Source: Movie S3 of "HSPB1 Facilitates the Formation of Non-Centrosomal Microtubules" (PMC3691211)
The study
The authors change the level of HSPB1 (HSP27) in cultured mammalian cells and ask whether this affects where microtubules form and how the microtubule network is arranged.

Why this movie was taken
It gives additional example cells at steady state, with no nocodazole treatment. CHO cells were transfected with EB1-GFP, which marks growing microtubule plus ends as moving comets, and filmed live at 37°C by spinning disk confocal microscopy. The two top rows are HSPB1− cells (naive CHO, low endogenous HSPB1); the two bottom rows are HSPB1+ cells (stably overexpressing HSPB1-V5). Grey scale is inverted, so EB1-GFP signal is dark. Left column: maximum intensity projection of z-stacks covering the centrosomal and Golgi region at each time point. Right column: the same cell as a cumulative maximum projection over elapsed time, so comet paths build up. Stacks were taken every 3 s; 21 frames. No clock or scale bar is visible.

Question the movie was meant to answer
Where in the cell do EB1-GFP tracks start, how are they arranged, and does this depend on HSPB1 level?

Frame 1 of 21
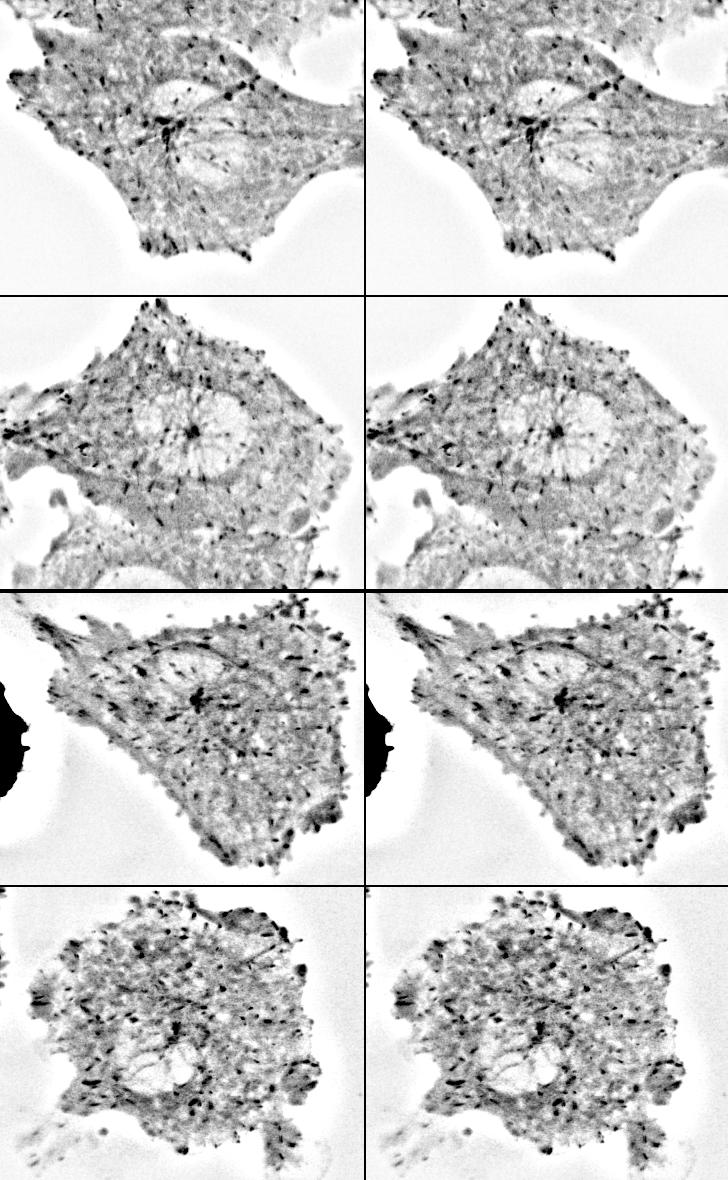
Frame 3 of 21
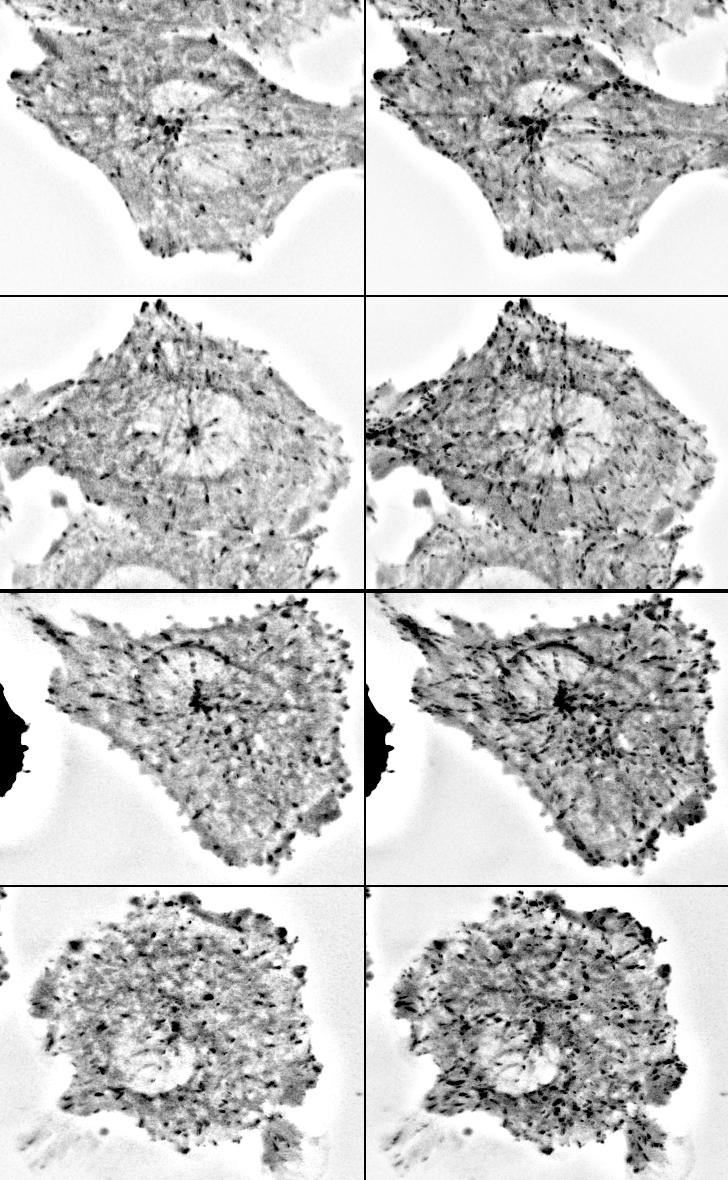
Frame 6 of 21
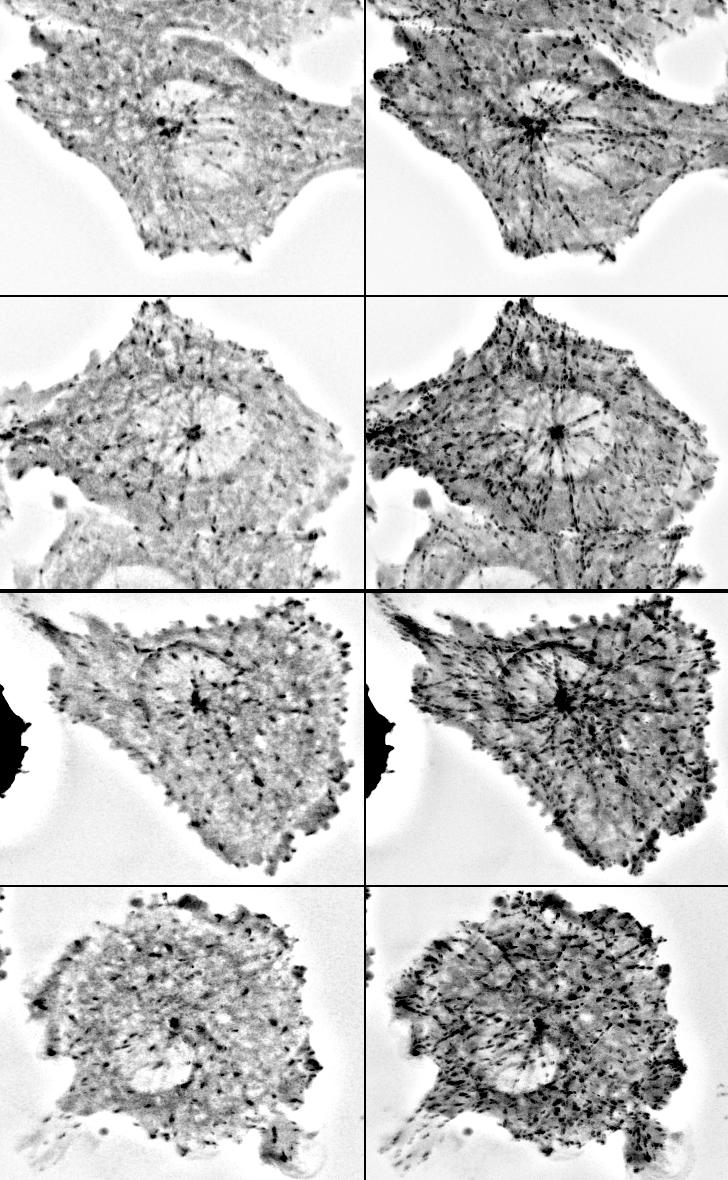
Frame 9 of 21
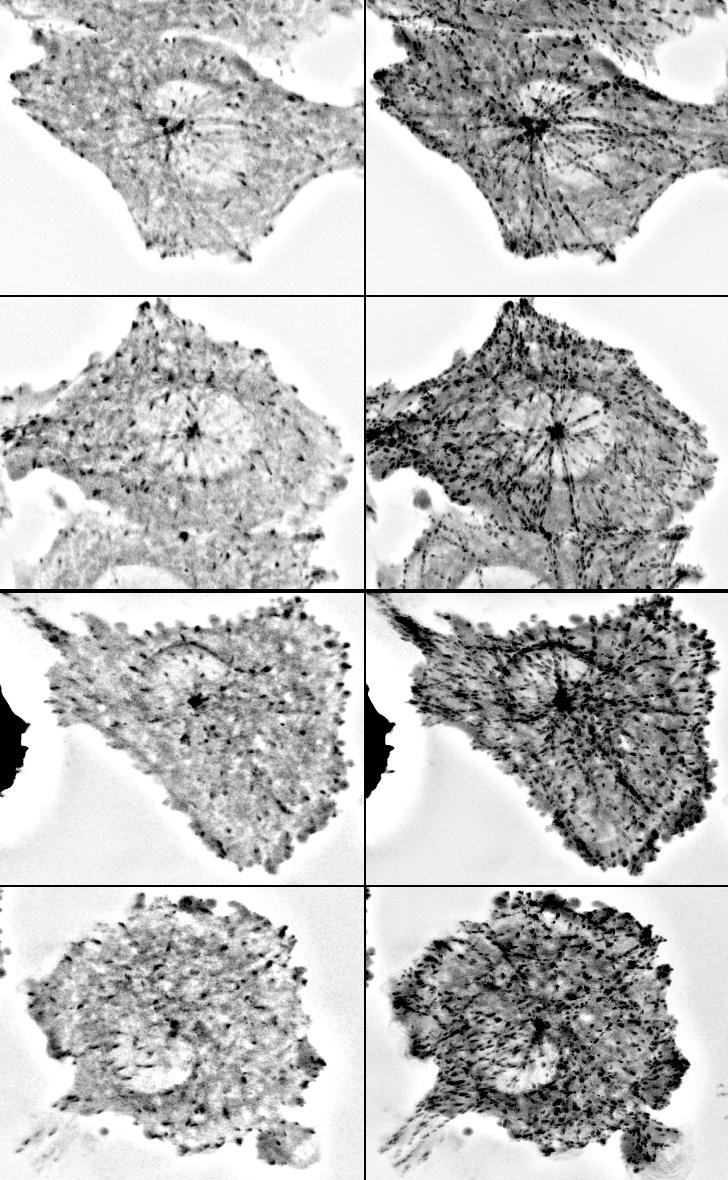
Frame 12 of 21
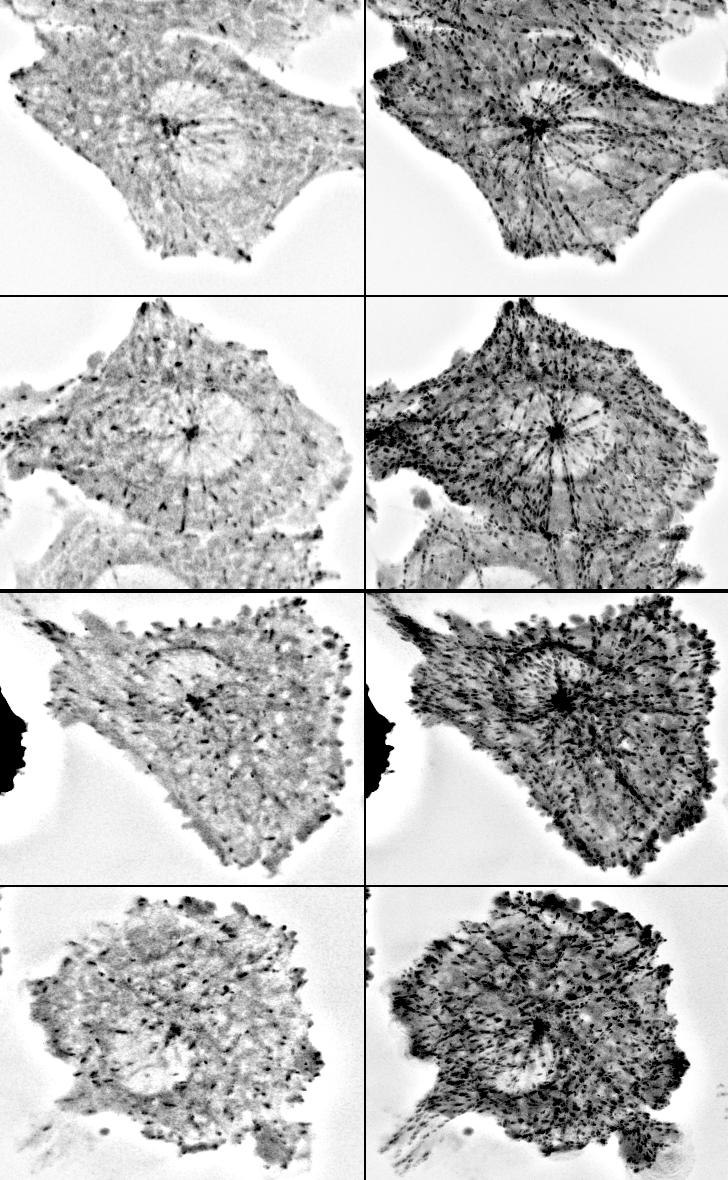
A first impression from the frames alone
Comets share one cell-wide axis and do not radiate from the centrosome-like focus. Seen: this cell's tracks run largely side by side past its focus, while both HSPB1− cells build spokes. My notes put comets near this focus at chance radiality, with about two-thirds near one axis. Inference: this is nematic order, not mere disorder, and a Golgi-nucleated tangential array does not obviously predict one axis through the whole cell. Growth guided along existing microtubules, released and aligned microtubules, or alignment with actin or adhesions could produce it. The cell is rounded in outline, so elongation of the outline alone is not an obvious cause. Slight directional blur could exaggerate the effect.

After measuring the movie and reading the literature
Common comet axis is probably mostly directional blur
In one cell the growing microtubule tips look lined up along a single axis, but a stationary dot outside that cell is stretched the same way and the tips' frame-to-frame movements show no strong cell-wide axis, so the alignment is probably mostly directional image blur, although a weak real alignment cannot be ruled out.

The first reader saw comets in the bottom HSPB1+ cell lying along one axis instead of pointing away from its focus, and suggested nematic order. In shape this is real: 63% of 632 elongated comets lie within 30 degrees of a 7-degree axis (S=0.49). The claim concerns one cell, and the decisive controls, beads and faster imaging, do not exist in this material.

Shape is not direction if blur is unequal. A stationary spot outside this cell is stretched along 7 degrees, and the one usable spot in Movie S2 along 95 degrees, near the 86-115 degree comet axes there: 2 of 2. Comet-free cytoplasm has the same horizontal bias in both HSPB1+ cells here and a vertical bias in the other five cells, slight in one.

Displacements depend much less on shape. This cell's motion order, 0.06±0.07 against a floor of 0.15, is the lowest of seven cells; the other six exceed their floors. Repeats gave 0.11-0.24, of which only a permissive setting exceeded its floor (0.20 against 0.16). With density and clutter matched, true order of 0.49 never measured 0.20 or less in 54 runs; true order of 0.2 did so in 17-50%. So strong cell-wide order is excluded, while weak order is open.

Several results count against a pure blur account. Simulated blur gives S=0.39, short of 0.49, and comets moving along the axis are hardly longer than those moving across it (1.75, 1.71). Background outside the neighbouring HSPB1+ cell is biased the other way. The top and left regions exceed their floors, 2 of 5 tried. The other cells have some real motion order, so their shape order is not a clean blur control. I therefore put blur as main cause at 78%, weak real order as a main contributor at 18%, and strong order at 4%.

Weak radiality survives: motion R=0.12±0.11, against 0.60-0.73 in the other three cells, though growth is still net outward. Of three HSPB1+ cells, two are low and one is as radial as controls, so I claim no HSPB1 effect. The paper describes and shows dispersed tracks for this cell (Fig S7) but no axis and no blur.

The source of the blur is untested; optics, stage movement, resampling or deconvolution could each produce it. What is left as new is a caution: comet shapes in this cell should not be read as growth directions without a blur control.

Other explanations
Numbers 1, 2 and the best explanation (as main cause of the look) compete; 3-5 concern radiality or add to them.
1. Strong cell-wide nematic order near the shape value: about 4%. For: shape S 0.49. Against: motion S 0.06-0.24, mostly below floor; a true 0.49 would be detected.
2. Real weak or local axial order (S up to about 0.3) as a main contributor: about 18%. For: top region S=0.33, axis 17 [floor 0.19]; left region 0.44, axis 1 [0.28], where leftward growth is also radial; whole cell 0.20 [0.16] with permissive detection; S=0.2 cannot be excluded; the aspect test did not show the predicted blur effect. Against: 2 of 5 sub-regions above floor without correction for multiple tests; right side at floor (0.18 [0.23]); nucleus and bottom had no usable excess.
3. Dispersed, weakly radial growth without a common axis, as in the paper: compatible with the blur account. For: R=0.12, outward 0.58. Against a general HSPB1 effect: 2 of 3 HSPB1+ cells have low R, 1 of 3 (M2, 0.73) is as radial as controls; HSPB1- range 0.42-0.62 in 4 cells.
4. Focus is not the centrosome: not excluded; would lower R but not create an axis.
5. Cell elongation: outline aspect 1.17, axis 153 deg, not 7, so unlikely.

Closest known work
PMC3691211 (opened, source; nearest): same cell, dispersed rather than centrosomal tracks; no axis or blur reported. What is left as new is only the blur caution for this cell.
PMC1971230 (opened at keyword passages): parallel microtubule array along the long axis of differentiating myoblasts; differs because those cells are spindle-shaped and the array was seen with labelled microtubules.
PMC4639703 (opened at keyword passages, review): interphase cells often have non-centrosomal arrays; no cell-wide axis in the passages read.
PMC4911123 (opened at keyword passages): EB3 tracking with altered nucleolin; microtubule disorganization, no axial order found there.
PMC2788420 (abstract opening only): parallel fibres along the long axis in myoblast differentiation.
PMC2705290 (tried, not in the open collection).
One search for blur biasing orientation found nothing on comets.

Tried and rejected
First four-frame chains gave too few tracks and the script failed. Pair-displacement histograms gave M3 S=0.26, axis 32 deg, without an error estimate; too noisy to rely on, and in the direction of weak order. Subtracting the mean orientation from shapes left R at 0.15; this removes a true axis too, so it does not test axial order. The image simulation had too few shuffled links (about 8, against about 36 in the data), so a point simulation with matched clutter was added (33-35); it stopped early on time after all planned settings had run. Aspect along versus across the shape axis was expected to show blur in M3 and did not (1.75, 1.71), although it did in 3 of the 4 other cells tested: M0, M2 and S2 HSPB1+ (also M1 in the same sense, 1.75 along, 1.56 across), an effect that real comet length could also give. Static-spot search found only 2 usable spots. Far-background noise did not identify the blur source.

